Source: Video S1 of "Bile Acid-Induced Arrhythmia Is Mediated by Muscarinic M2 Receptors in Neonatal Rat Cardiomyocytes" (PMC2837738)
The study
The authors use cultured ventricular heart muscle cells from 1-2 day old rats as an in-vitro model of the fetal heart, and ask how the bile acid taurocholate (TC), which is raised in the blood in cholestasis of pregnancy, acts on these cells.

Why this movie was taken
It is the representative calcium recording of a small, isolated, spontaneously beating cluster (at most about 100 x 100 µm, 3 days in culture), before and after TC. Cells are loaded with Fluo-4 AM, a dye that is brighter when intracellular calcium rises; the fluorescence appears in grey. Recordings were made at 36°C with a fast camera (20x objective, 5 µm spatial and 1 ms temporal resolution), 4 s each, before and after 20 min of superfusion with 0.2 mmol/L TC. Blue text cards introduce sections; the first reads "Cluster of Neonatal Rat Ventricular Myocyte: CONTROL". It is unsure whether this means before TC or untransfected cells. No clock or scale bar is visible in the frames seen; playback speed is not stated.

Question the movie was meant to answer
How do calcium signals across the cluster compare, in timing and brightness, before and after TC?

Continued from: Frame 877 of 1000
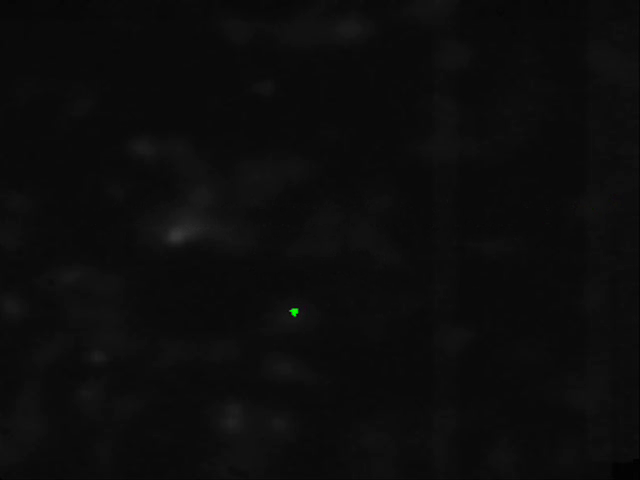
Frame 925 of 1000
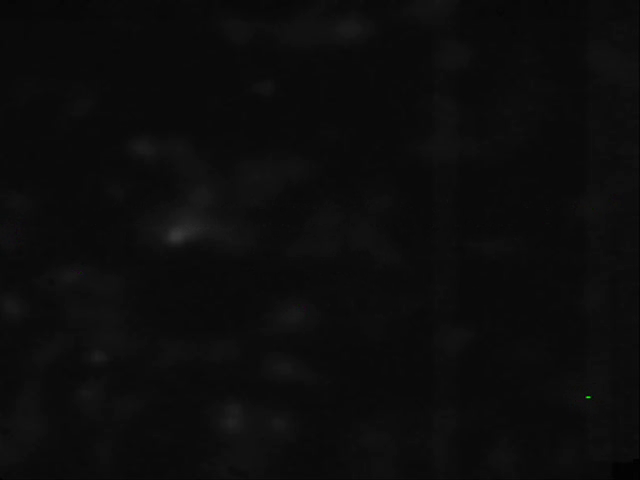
The M2-knockdown myocytes under taurocholate complete another brief calcium transient, at a small site over a modestly bright spot of the background. The site crosses the cutoff at about frame 883, holds a high core from about 893 to 909, drops to middle level by 917 and is down to a pinpoint now, about 42-44 frames in all. It reaches the top level before clearing, so a weak signal slipping early below the cutoff is a poorer explanation for its brevity, if scaling matches. This supports M2 being needed for taurocholate's prolonged calcium, though only a few local events are seen.

The decline is about as quick as the rise, without control's slower fade. Prompt uptake by SERCA could contribute, but thresholding also shapes this profile. The site stays in place, so no wave is evident.

The earlier low-level spot finishes fading by 881. A patch at the opposite edge crosses the cutoff at 883, together with the active site, stays at the lowest level and fades by 905. The shared onset could mean coupled excitation of a cell at the edge, but coincidence or artefact is not excluded; coordinated beating remains unproven.

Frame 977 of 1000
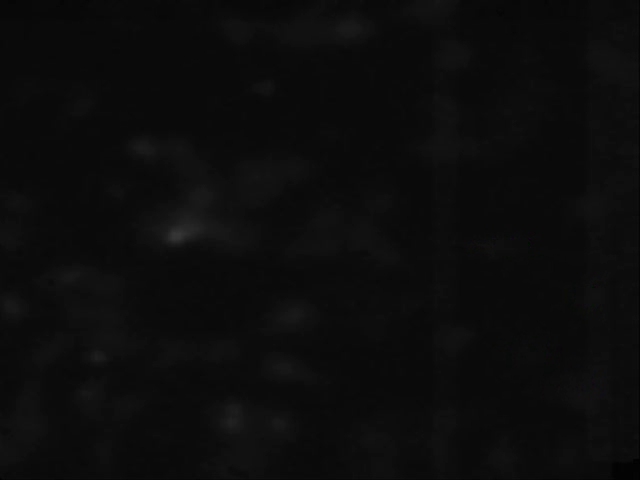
The M2-knockdown myocytes under taurocholate now fire as a group, the clearest coordinated activity in this section. Nothing is above the cutoff at 931; three neighbouring sites appear together at 933 and have high cores by 935. A fourth appears at 935, climbs more slowly, and gains a high core only at about 943-949. All decline and are below the cutoff by 977, within about 34-44 frames, without a second rise. Fast entry and release, then timely repolarization and removal by SERCA and the exchanger, would explain this brief, complete cycle, and it agrees with the 232 ms caption.

The closely spaced pair is the strongest at onset and clears first, and the fourth site lags by only about two frames at onset, so excitation probably passes between coupled cells with a short delay; a shared trigger from unseen cells is possible. A low-level bridge links the pair from about 935 to 945, starting only after both had risen separately, so no calcium wave is shown.

My doubt about coordinated beating now eases for this group, though the other sites seen earlier, and the tapered body, do not cross the cutoff with it.

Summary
Neonatal ventricular myocytes beat when membrane depolarization admits calcium through L-type channels and triggers reticulum release. SERCA and the sodium-calcium exchanger then restore rest, while gap junctions can coordinate neighbours. Here a probably thresholded overlay marks raised calcium on a grey background that is a still picture in each section, so only the overlay reports activity.

In control (about frames 157-249), three separated sites rose in turn; two cleared after 30-34 frames and the third was nearly clear when the recording ended. The caption gives 230 ms. Under 0.2 mM taurocholate, a small site rose slowly and shifted sideways (377-415). Two neighbouring groups then rose almost together (419-427) and stayed above cutoff to the end of the section (613), over 185 frames, with renewed rises at 577-583 and from about 603; the caption gives 1691 ms. In the section labelled M2 siRNA plus taurocholate, single sites completed brief transients (821-867, 883-925). Four neighbours then fired nearly together and cleared (933-977); the caption gives 232 ms. M2 signalling may therefore link taurocholate to prolonged calcium, probably by slowing removal or delaying repolarization.

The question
Partly answered. Timing differs: control sites switched on and cleared briefly, whereas two treated groups were never seen to clear. If 230 ms corresponds to a control site's 30-34 frames, 1691 ms is about 220-250 frames, in keeping with the treated groups' truncated episode, though the movie does not define transient time, playback may differ and the first treated site was brief (377-415). Synchrony is unresolved: control sites fired separately, while treated groups started within a few frames of each other, peaked apart at 577-583 and rose together from about 603. Brightness is not answered, because the overlay shows coarse levels with unknown scaling, both conditions reach the top one, and the background carries no resting signal over time. The background patterns of the three sections do not match, so these are probably different fields or clusters, not the same cells before and after.

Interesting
1. Treated groups rose again before clearing (577-583 and 603-613). This could reflect early afterdepolarizations or release from an overloaded reticulum, a possible arrhythmia trigger. Confidence is moderate that the last rise is real, since it builds steadily in both groups, and low for the cause. Simultaneous voltage and unthresholded calcium imaging, with nifedipine or ryanodine, would separate them.

2. The first treated rise (377-415) lay where a strand later joined the two groups (461-499 and 543-565), and the first group rose beside its last remnant. One cell or process may link the groups and lead into their activity. Confidence is low to moderate, because the strand was silent while the groups rose. Raw calcium at that site, and gap-junction blockade, would test it; in other work taurocholate slows conduction in newborn rat hearts (PMC5608194).

3. M2-knockdown cells kept brief transients despite taurocholate (821-977), suggesting that prolongation needs M2. In other work, the slowing of beating by conjugated bile acids partly depended on M2 and Gi (PMC5940781). Confidence is moderate for the association and low for the mechanism: potassium-channel opening through M2 should shorten action potentials. Scrambled siRNA, knockdown without taurocholate, an M2 antagonist, pertussis toxin and a cAMP sensor would test this. Near-simultaneous firing of four knockdown neighbours, unlike the staggered control sites, may reflect only a different cluster.

